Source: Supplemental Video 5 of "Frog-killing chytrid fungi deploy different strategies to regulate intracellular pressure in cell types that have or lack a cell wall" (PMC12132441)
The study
The authors use live imaging, osmotic changes and inhibitors to ask how this fungus handles internal pressure in its walled sporangia and in its wall-less swimming zoospores.

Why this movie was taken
To examine small organelles in zoospores under different conditions. Four panels, each a representative zoospore flattened under an agarose pad in 0.1X Bonner's salts (a dilute salt solution). Top: 0 mM (left) and 100 mM (right) sorbitol, which raises external osmolarity. Bottom: 0 nM (left) and 50 nM (right) bafilomycin A1, a vacuolar-ATPase inhibitor. Cells had been under these conditions for about 35 min before imaging. Brightfield only, no fluorescent marker, shown with inverted contrast. Arrowheads mark example organelles, which the caption calls contractile vacuoles. Images were acquired every 250 ms for 3 min; clock in min:s; scale bars 5 µm. The bottom right panel is black by the last frame; the reason is not stated.

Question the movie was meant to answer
Do external osmolarity and vacuolar-ATPase inhibition affect the size or behaviour of these organelles, and if so how?

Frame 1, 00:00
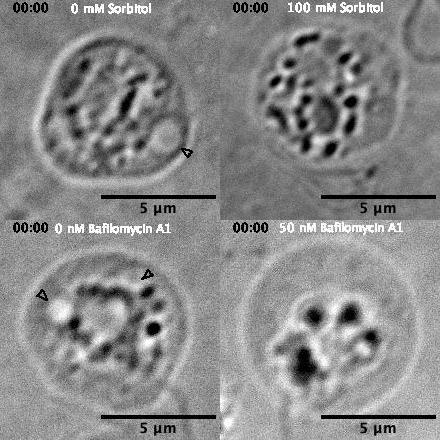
These zoospores have no cell wall, so only a plasma membrane separates their solute-rich cytoplasm from the dilute salts outside, and water should enter continuously by osmosis. In other protists, contractile vacuoles collect this water and expel it at the cell surface. The vacuolar-ATPase is thought to power filling by pumping protons, which drives solute uptake that water follows. Sorbitol should reduce the water influx, while bafilomycin should block the pump.

After about 35 min of treatment, the cell without sorbitol holds one round, smooth vacuole about 1.7 µm across, pressed against the plasma membrane, where it could discharge. The bafilomycin control has a vacuole of about 1 µm near its edge; its second arrowhead marks a site with no distinct vacuole yet, perhaps one that is empty or very small. Neither the sorbitol-treated nor the bafilomycin-treated cell has a marked or obvious vacuole. The compact dense bodies in all four cells are probably lipid globules and other organelles. In bafilomycin they cluster centrally, leaving a broad, clear outer cytoplasm, and the cell is the widest, at nearly 8 µm. That would fit water retention, but flattening and cell-to-cell variation could also explain it. One frame cannot show whether any vacuole is cycling.

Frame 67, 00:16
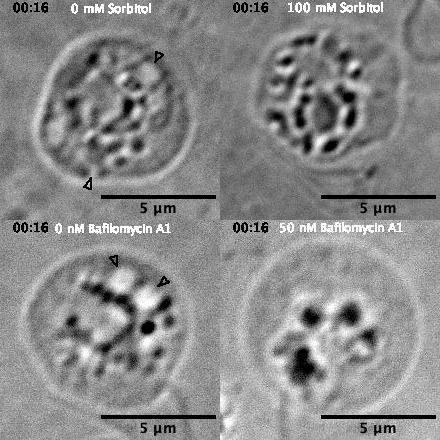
Both untreated zoospores are cycling water through several contractile vacuoles that work out of step. The large vacuole in the cell without sorbitol persists until about 00:08 and is gone by 00:11, while another fills further along the edge. In the bafilomycin control, the first vacuole swells slightly, is clearly smaller at 00:11 and is gone by 00:14. That intermediate size favours emptying over drifting out of focus, though expulsion through the membrane is inferred. Meanwhile, the second marked site and a neighbour grow into round vacuoles about 1 µm across, supporting the earlier guess that this site was empty or very small.

Emptying takes only seconds, while filling is slower, as expected if pump-driven solute uptake draws water in gradually and discharge is a brief release. Staggered cycles probably keep water export fairly steady; neither cell visibly swells.

No vacuole cycles in sorbitol or bafilomycin. The sorbitol cell's dense bodies still shift, so its cytoplasm is not immobilised; reduced water influx could explain the absence there, and pump block in bafilomycin.

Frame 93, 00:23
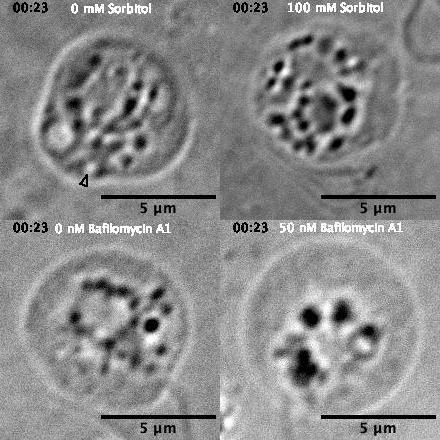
The control zoospores enter a discharge phase. In the bafilomycin control, the two neighbouring vacuoles stay round and about 1 µm wide until 00:20. The first is gone by 00:21, when only a remnant of the second remains, and that has gone by 00:22. Nearby dense bodies then move into the vacated space, which favours real collapse over focus drift. No replacement is obvious by 00:23, so my earlier idea of fairly steady export is too strong: these two emptied almost together, perhaps because both reached a similar fullness or release trigger.

In the cell without sorbitol, the marked vacuole near the edge disappears between 00:20 and 00:21, while an unmarked one on the opposite side becomes larger and rounder, so this cell still staggers its cycles. Neither cell visibly shrinks, as expected if each vacuole holds only a small share of cell volume.

The sorbitol cell's dense bodies rearrange, but neither it nor the bafilomycin cell forms a cycling vacuole.

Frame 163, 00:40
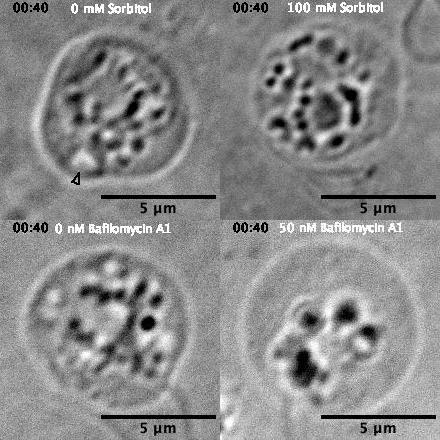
Both untreated zoospores refill and discharge again, so their contractile vacuoles are running repeated cycles. In the cell without sorbitol, the large unmarked vacuole stays about 1.2 µm wide until 00:32 and is gone by 00:35. The small marked vacuole nearby grows gradually to roughly 1 µm by 00:37, then looks irregular at 00:40, perhaps because it is starting to empty or joining a neighbour. This again fits slow filling and fast release.

In the bafilomycin control, small vacuoles begin to appear in the outer cytoplasm by 00:26 and enlarge into a crowded cluster by 00:32–00:35. The pause after the joint discharge was therefore brief. By 00:40 the cluster has thinned and another vacuole has formed elsewhere along the edge. Small vacuoles may fuse as they fill, but no fusion is resolved.

Dense bodies shift in the sorbitol cell. In bafilomycin they hardly move, apart from a faint curved outline that appears beside one, possibly through a focus change. Neither cell shows a fill-and-empty cycle, consistent with low water influx in sorbitol and blocked filling in bafilomycin. The stillness in bafilomycin leaves a second possibility, that this cell is less active in general.

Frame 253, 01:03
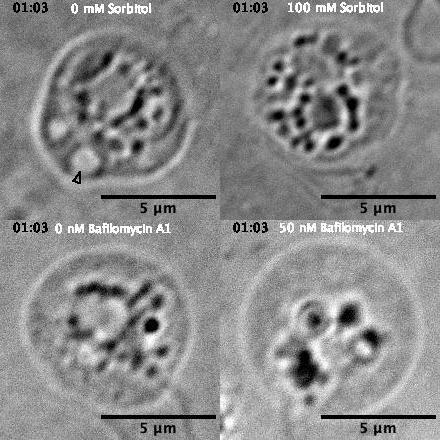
The bafilomycin control completes another fill-and-empty round. Its contractile vacuoles enlarge until about 00:52, when one on the flank and one further along the edge are each about 1 µm wide, beside a smaller flank neighbour of roughly 0.75 µm. The flank pair stays full until 00:55, then collapses together: within half a second both have shrunk sharply, and both are gone by 00:57. The third vacuole does not join them. It slowly becomes smaller, lasts until 01:00 and disappears within the next half second. The outer cytoplasm is then nearly clear, as after the 00:22 discharge. Two neighbours of unequal size emptying at once suggests a shared local trigger or a connection between them, although chance is possible, while the third shows that the trigger did not act on the whole cell.

In the cell without sorbitol, the irregular marked vacuole was not emptying at 00:40, as I had suggested. It broadens and rounds up to about 1.3 µm by 00:59, probably through continued filling or fusion with neighbours, while a second vacuole appears nearby by 01:03.

Neither treated cell cycles. In bafilomycin, the curved outline around one dense body comes and goes without progressive growth, so it is unlikely to be a filling vacuole.

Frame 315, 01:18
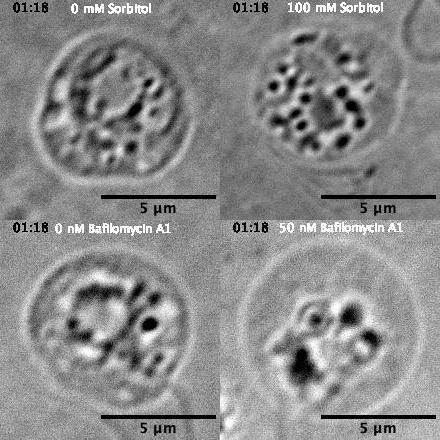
The zoospore without sorbitol now discharges the contractile vacuole it had been filling since about 00:37. The marked vacuole, about 1.3 µm wide at 01:03, has shrunk to roughly 0.9 µm by 01:05 and is gone by 01:08, so at least 20 s of enlargement ends in no more than about 5 s of emptying. That intermediate size argues against simple focus drift, and the vacuole lies against the plasma membrane, where its water could leave. Its neighbour on the flank keeps enlarging until about 01:11, while a smaller, elongated vacuole becomes distinct beside it. By 01:18 the flank vacuole is less round, but whether it is emptying or only changing shape is unclear.

The bafilomycin control begins refilling about 5–8 s after its clearance: a clear patch widens beside the round dense body and a small vacuole appears near the edge from about 01:08. More irregular patches follow in its outer cytoplasm by 01:13–01:18, probably early, partly filled compartments.

The sorbitol cell rearranges its dense bodies and the bafilomycin cell changes only slightly; neither shows filling and emptying.

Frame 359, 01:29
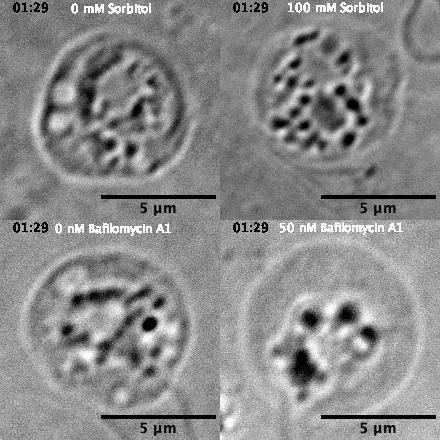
The cell without sorbitol is mainly filling its contractile vacuoles, while the bafilomycin control fills some and empties others. In the cell without sorbitol, the elongated vacuole and its less round neighbour on the flank both become rounder by 01:24–01:26, each about 1 µm wide, and both remain at 01:29. The shape seen at 01:18 was therefore more likely remodelling or continued filling than emptying. Rounding fits a membrane growing tauter as water enters. Although they lie side by side, a dense boundary persists between them, so these two remain separate compartments rather than fusing.

In the bafilomycin control, a flattened compartment beside the chain of dense bodies rounds up by 01:22, stays full until 01:25 and is gone by about 01:27, while the chain itself stays sharp, so this is probably a discharge. A smaller vacuole on the flank, distinct from about 01:24, fades between 01:28 and 01:29. Filling continues alongside: a small vacuole near the edge becomes more distinct, and a pale, possibly two-lobed one broadens in the outer cytoplasm from 01:26, perhaps from smaller vacuoles joining. Release is therefore local here, not a clearance of the whole outer cytoplasm.

The sorbitol cell still forms no cycling vacuole. In bafilomycin, the curved outline vanishes by 01:29 as the dense body it surrounded looks larger and darker, suggesting a shift in depth rather than vacuole discharge.

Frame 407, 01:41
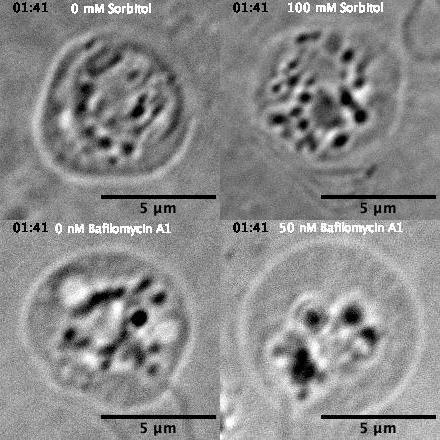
The bafilomycin control consolidates water into fewer, larger contractile vacuoles by fusion. Its two-lobed compartment is clearly a larger and a smaller lobe until 01:39. The smaller lobe then closes on the larger one at 01:40, and within the next half second there is a single round vacuole about 1.3 µm wide. The larger lobe grows as the smaller one is lost, so merging explains this better than discharge of the small lobe. On the opposite flank, irregular clear patches become one round vacuole of about 1 µm, through filling, merging or both. A smaller vacuole at the edge vanishes between 01:29 and 01:31, so discharge, if that is what happened, does not require a fixed size.

The cell without sorbitol empties its flank pair in turn. One is already smaller at 01:30 and gone by 01:31, while its neighbour stays round for several seconds more, then shrinks from about 01:37 and is only a small remnant at 01:41. This supports separate compartments with their own release timing. The site that emptied first is already collecting water again by 01:37–01:38, about 6 s later.

Neither treated cell cycles. In bafilomycin, the curved outline returns as its dense body fades, again fitting a depth change.

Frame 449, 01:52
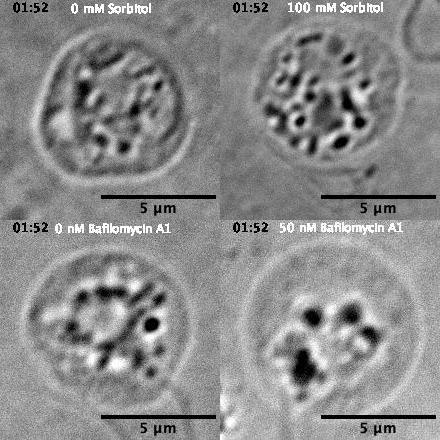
The bafilomycin control discharges its two large contractile vacuoles together, although they lie on opposite flanks. Both are large at 01:43 and clearly smaller at 01:45, and both collapse within the following half second, while nearby dense bodies stay sharp, so emptying is more likely than focus drift. The round dense body beside one then moves outward into the vacated space. A shared trigger, such as a calcium signal or rising membrane tension, could explain this timing, but so could similar fullness or chance. The outer cytoplasm also cleared at about 00:22 and 01:03, hinting at a cell-wide rhythm of roughly 40 s, though the separate discharges between 01:25 and 01:31 weaken that idea. Refilling starts quickly: irregular pale compartments appear near the edge by 01:48 and grow more distinct by 01:52.

The cell without sorbitol refills by joining compartments. Two small flank vacuoles lie in contact from about 01:45 to 01:51, then become one irregular vacuole about 1.1 µm wide within half a second at 01:52. Their combined area hardly changes, as expected if they fused rather than one emptying.

Neither treated cell cycles. In bafilomycin, the curved outline fades as its dense body darkens, again fitting a depth change.

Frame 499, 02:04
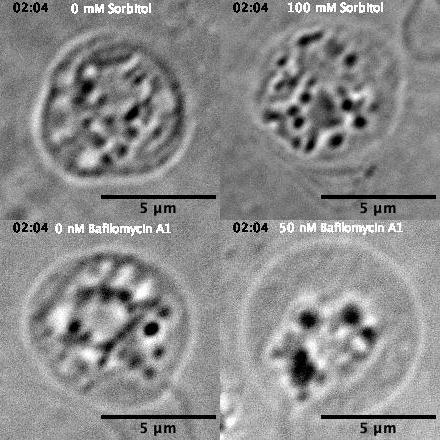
The bafilomycin control is in the filling half of its cycle, about 17 s after its paired discharge. On one flank, an irregular pale compartment broadens from 01:58 and is a distinct vacuole about 1 µm wide by 02:04. Several smaller compartments brighten along the opposite side, some elongated, so water is probably gathering in many sites before consolidating, though no fusion is resolved. A small compartment deeper in the cell fades between 01:56 and 02:00, perhaps by emptying, merging or leaving focus. The larger ones persist, so this fits the suggested 40 s rhythm but does not yet test it.

The cell without sorbitol keeps staggering its cycles. Its flank vacuole rounds up by 01:54–01:56, shrinks and is largely gone by 02:00–02:02, while another fills further along the edge, elongated at 02:02 and a rounder 0.9 µm by 02:04.

Neither treated cell cycles; their dense bodies only shift modestly.

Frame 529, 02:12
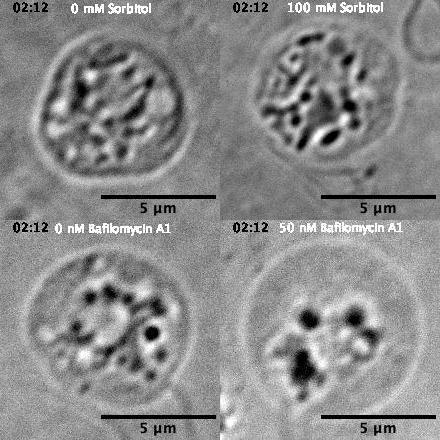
The bafilomycin control empties its outer cytoplasm again, only about 25 s after its paired discharge at 01:45, so the 40 s cell-wide rhythm I suggested looks too regular. Its flank contractile vacuole stays about 1 µm wide until 02:09, shrinks by 02:10 and is gone by 02:11, while a small vacuole beside it, already visible at 02:08, remains nearer the plasma membrane. On the adjacent side, a second vacuole of about 0.9 µm has rounded up against the dense bodies. It holds until 02:10 and is shrinking fast by 02:12, about a second behind the flank one. The smaller compartments nearer the membrane fade more gradually from about 02:08; slow emptying, drainage into neighbours or a focus change could explain that, and no fusion is resolved. Discharge thus seems set mainly by each vacuole's own state, with occasional near-synchrony.

The cell without sorbitol loses the edge vacuole that had rounded up at 02:04, while across the cell a pale patch rounds into a vacuole about 1.2 µm wide by 02:08 and persists, so its cycles remain staggered.

Neither treated cell cycles, though the sorbitol cell's dense bodies keep rearranging.

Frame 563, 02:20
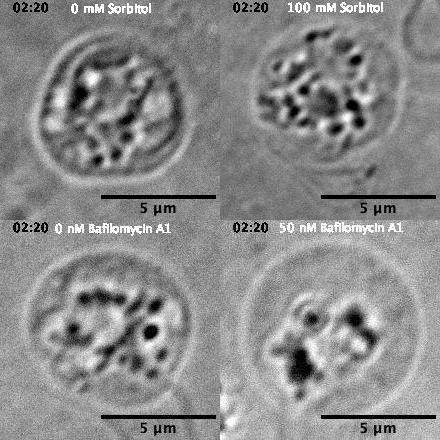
Both untreated zoospores are mostly filling, with no large discharge. In the cell without sorbitol, the contractile vacuole that rounded up by 02:08 stays against the edge at about 1.2–1.3 µm through 02:20, while pale compartments on the opposite flank broaden but remain irregular. Holding at nearly full size for over 10 s suggests that filling slows near the end or that release waits for a trigger; this movie cannot separate these.

In the bafilomycin control, the small vacuole left near the plasma membrane at 02:12 fades by about 02:16, probably by emptying, while a pale compartment on the opposite edge broadens, so refilling overlaps with the last loss.

The sorbitol cell changes most, but not by cycling: elongated dense bodies along one side become compact and spread apart, as if organelles are turning or moving in depth. Its cytoplasm is therefore still mobile, so general arrest is unlikely to explain the missing vacuoles. In bafilomycin, the curved outline returns as its dense body fades, again fitting a depth change.

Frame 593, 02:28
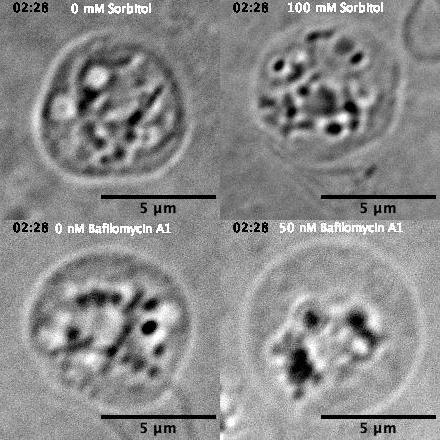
The zoospore without sorbitol releases the contractile vacuole it had held near full size since 02:08, while others take over filling. That vacuole, against the edge, is already a little smaller by 02:22–02:24, then shrinks quickly through 02:25, leaves a small remnant at 02:27 and is gone by 02:28. The held plateau therefore ends in the same few-second emptying as before. Across the cell, the irregular flank compartments resolve: the larger rounds up to about 1.1 µm, while the smaller one beside it fades between 02:25 and 02:27. It may have discharged or drained into its neighbour; no connection is resolved. A third vacuole, deeper in the cytoplasm, grows from about 0.7 to 1 µm, so filling does not require contact with the visible edge.

The bafilomycin control keeps refilling, its pale compartments on both flanks becoming broader and more distinct.

Neither treated cell cycles; in bafilomycin, the curved outline again comes and goes without growing.

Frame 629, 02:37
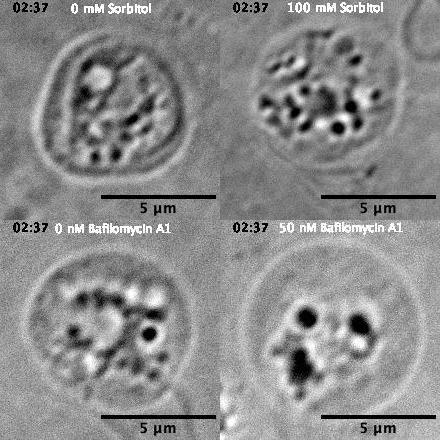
The bafilomycin control goes from filling to discharge on both flanks, a few seconds apart. The compartment beside the round dense body is still broad at 02:29 and gone by 02:31. On the opposite flank, two touching vacuoles, about 0.9 and 0.55 µm wide, become one round contractile vacuole about 1.2 µm wide within half a second after 02:30. Rounding this fast, with no compartment left behind, is best explained by fusion rather than slow filling. That vacuole is slightly smaller by 02:34 and gone by 02:35, so the merged vacuole lasts only about 5 s before release. Meanwhile two small vacuoles become distinct elsewhere in the outer cytoplasm, so collection restarts before the last discharge ends.

The cell without sorbitol empties its flank vacuole, which shrinks from about 02:31 and is gone by 02:34. Its deeper vacuole enlarges to about 1.2 µm and persists, so neighbours again release independently.

Neither treated cell cycles. In bafilomycin, two dense bodies become rounder and darker as the curved outline fades, and the small bright spot beside one shows no fill-and-empty change.

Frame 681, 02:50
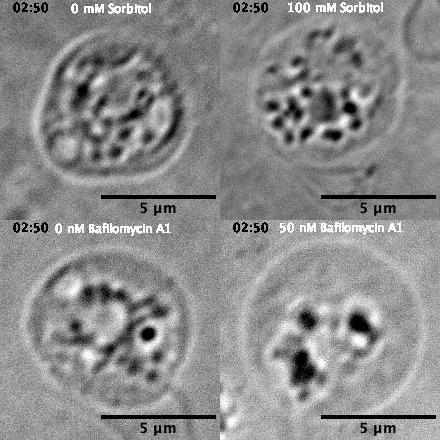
Both untreated zoospores hand water export from one contractile vacuole to another. In the cell without sorbitol, the deeper vacuole stays about 1.2 µm wide until 02:43, shrinks and elongates through 02:46–02:48, and is only a small remnant at 02:50. It lay away from the visible edge, so it may have discharged through the membrane above or below, although drainage inside the cell is possible. Meanwhile, two others fill. One, near the edge further along the same side, becomes distinct and round by 02:46, at about 1.2 µm. The other lies across the cell, at about the site that emptied by 02:28, where a compartment spreads along the edge from about 02:42 and is the broadest in the cell by 02:50. The same place is thus used again after about 15 s, as if parts of the cortex serve as repeated collecting sites.

In the bafilomycin control, the smaller of two adjacent vacuoles vanishes by 02:39. Its neighbour persists to about 02:45 without clear growth and is gone by 02:46, when nearby dense bodies spread toward the vacated space. Across the cell, another enlarges slowly to about 1.1 µm by 02:50, so filling again overlaps with emptying.

Neither treated cell cycles. The sorbitol cell's dense bodies keep moving, while the bright spot in bafilomycin persists almost unchanged, unlike a working vacuole.

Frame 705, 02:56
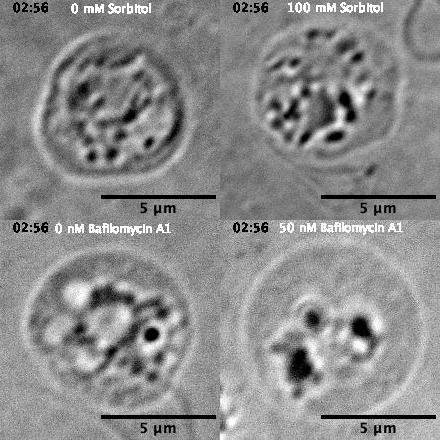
The two untreated zoospores are in opposite phases of water handling: one empties a contractile vacuole while the other mainly fills. In the cell without sorbitol, the round vacuole near the edge that was about 1.2 µm wide at 02:50 persists at 02:51, is smaller and fainter by 02:52 and is gone by 02:53, and dense bodies beside it stay sharp, so rapid emptying again fits better than focus drift. The broad compartment on the opposite flank outlasts it, though its outline becomes less distinct by 02:56.

In the bafilomycin control, the vacuole near the edge rounds up and reaches about 1.2 µm, while two paler compartments along the same side broaden to a similar size. Several sites therefore fill in parallel without an obvious discharge.

Neither treated cell cycles. The sorbitol cell's dense bodies rearrange and its clear margin becomes more angular on one side, possibly through cortical activity or a focus change. In bafilomycin, the curved outline merely returns.

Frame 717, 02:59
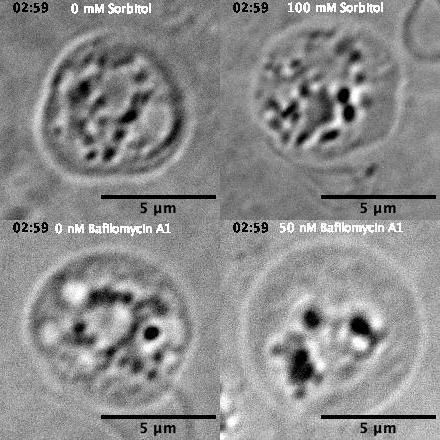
The untreated zoospores are still exporting water at different phases as the recording nears its end. In the cell without sorbitol, the broad flank compartment becomes a clearer oval about 1.3 by 1.7 µm by 02:59, and the dense body beside it disappears from view. The fainter outline at 02:56 was therefore not the start of discharge; continued filling or merging is more likely.

In the bafilomycin control, the round vacuole near the edge stays about 1.1 µm wide, while the two paler compartments contract between about 02:57 and 02:58.5, one to a compact spot and the other to a fainter patch. Partial emptying or rounding could explain this, and neither has fully gone. On the opposite edge, a clear compartment beside the round dense body broadens by 02:58–02:59, so collection continues elsewhere.

Neither treated cell cycles. The bafilomycin cell also keeps a constant width of about 7.8 µm, so losing visible vacuole cycles has not caused measurable widening over three minutes. It may have reached a new water balance before imaging, but changes in thickness are hidden. Its interior has also been much stiller throughout than in the other three cells, so the missing cycles could reflect a general loss of activity as well as a blocked pump. One cell per condition supports, but cannot establish, dependence on osmotic influx and the pump.

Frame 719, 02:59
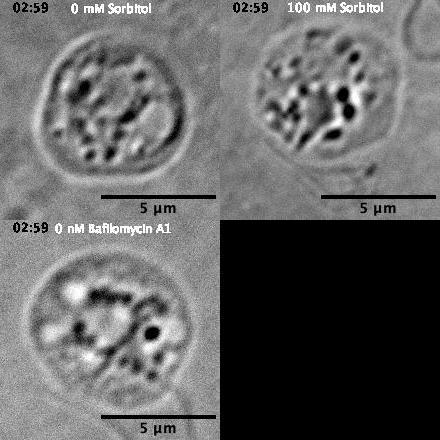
The untreated zoospores show no new filling or discharge in this last fraction of a second, which is too short for most of their discharges. In the cell without sorbitol, the broad flank vacuole is still present, and the bafilomycin control keeps its vacuole near the edge and both contracted compartments. The sorbitol cell's dense bodies shift only slightly. The bafilomycin-treated cell's image is missing from this frame, so the blank panel is not evidence of lysis; the cell was intact just before, and the panel probably reflects a slightly shorter recording.

Over three minutes, each untreated cell repeatedly filled vacuoles slowly and emptied them within about half a second to a few seconds, while neither treated cell showed one complete cycle. This fits sorbitol lowering the water load and bafilomycin blocking the pump that probably drives filling. Vacuoles too small to resolve, or cycles longer than the recording, remain possible in the treated cells.

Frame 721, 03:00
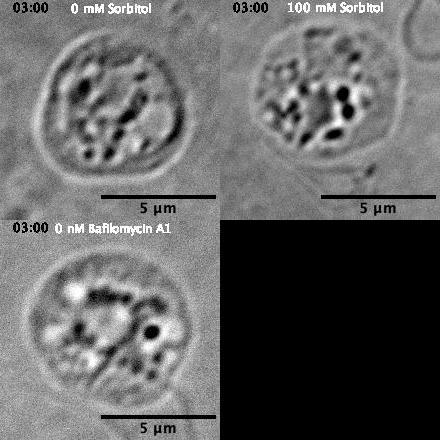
The untreated zoospores complete no further filling or emptying in this last step, which is too short for most of their discharges. In the cell without sorbitol, the broad flank vacuole remains against the edge as a dense body becomes clearer beside it. The bafilomycin control keeps its round vacuole near the edge, the paler compartments and the newer one beside the round dense body. Both cells are thus still holding collected water when the recording stops, and the emptying of these vacuoles is never recorded.

The sorbitol cell's small dense bodies rearrange slightly, and a few now appear to outline tiny pale spots near one edge. These are probably gaps between moving organelles or a depth change. A change this brief cannot show that they are filling vacuoles, but very small compartments remain possible. The bafilomycin-treated cell's panel stays blank and says nothing about the cell's fate.

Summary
Wall-less zoospores in dilute salts should gain water continuously by osmosis. Both untreated cells handle it with several contractile vacuoles that fill over roughly 10–20 s or more, reach about 1–1.7 µm, and vanish within half a second to a few seconds. Smaller compartments sometimes fuse into one round vacuole before release. Intermediate sizes, with neighbouring bodies still sharp, favour emptying over focus drift; release through the plasma membrane is inferred. In the amoeba Dictyostelium, the vacuole fills as solutes are pumped in and water follows, then discharges through a pore (PMC5012570).

In the cell without sorbitol, discharges are staggered: for example, one vacuole enlarges from about 00:37 and is gone by 01:08, and others empty by 01:31, 01:42, 02:28, 02:50 and 02:53. A broad one is still present at 03:00. The bafilomycin control sometimes empties two vacuoles together, at 00:20, 00:55 and 01:45, and at other times one by one, as at 01:26.

The sorbitol and bafilomycin cells show no resolved fill-and-empty cycle. The sorbitol cell's dense bodies keep moving, but the bafilomycin cell's interior is nearly still. The bafilomycin cell's width stays at 7.8 µm, and neither treated cell obviously swells. Lower water influx and blocked proton pumping, respectively, probably explain this.

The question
Partly. Yes, in these cells: large cycling vacuoles are present in both untreated zoospores and absent with 100 mM sorbitol or 50 nM bafilomycin. The frames at 00:00, 02:04 and 02:50 show the contrast in presence and size; the sequences at 01:03–01:08 and 01:43–01:46 show emptying, with no equivalent in treated cells. This supports dependence on osmotic load, where the cytoplasm is clearly still active. For the vacuolar-ATPase the support is weaker, because the treated cell is so still that a general loss of activity could also stop its vacuoles. The movie does not give a dose response or show whether treated vacuoles are absent, very small or very slow. Each condition has one cell, viewed after about 35 min, and the bafilomycin panel is blank in its last half second. Expulsion and pump activity are not directly imaged.

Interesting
1. Three pairs of vacuoles in the bafilomycin control collapsed within about half a second of each other, at 00:20, 00:55 and 01:45, the last on opposite flanks. With about 19 visible discharges, chance would give roughly one such pair. A shared signal, such as calcium or membrane tension, could trigger release, but one cell and irregular timing elsewhere keep confidence in coordination low. Test many cells against randomised discharge times, with calcium imaging.

2. Vacuoles appear to fuse before discharge: a two-lobed compartment became one larger round vacuole at 01:40, two touching ones became one at 02:30, and in the cell without sorbitol two became one at 01:52 with little change in total area. Confidence is moderate, since membranes are not labelled here. Label vacuole membrane and lumen, and image quickly in three dimensions.

3. The bafilomycin cell has coarse, centrally clustered dense bodies, a broad clear periphery, a constant width and very little internal movement. It may have reached a new water balance, pump inhibition may rearrange organelles, or this cell may be damaged. The appearance is clear, its cause uncertain. Measure volume, organelle movement and viability in many cells from the moment of drug addition, with lipid and acidic-compartment dyes and washout.

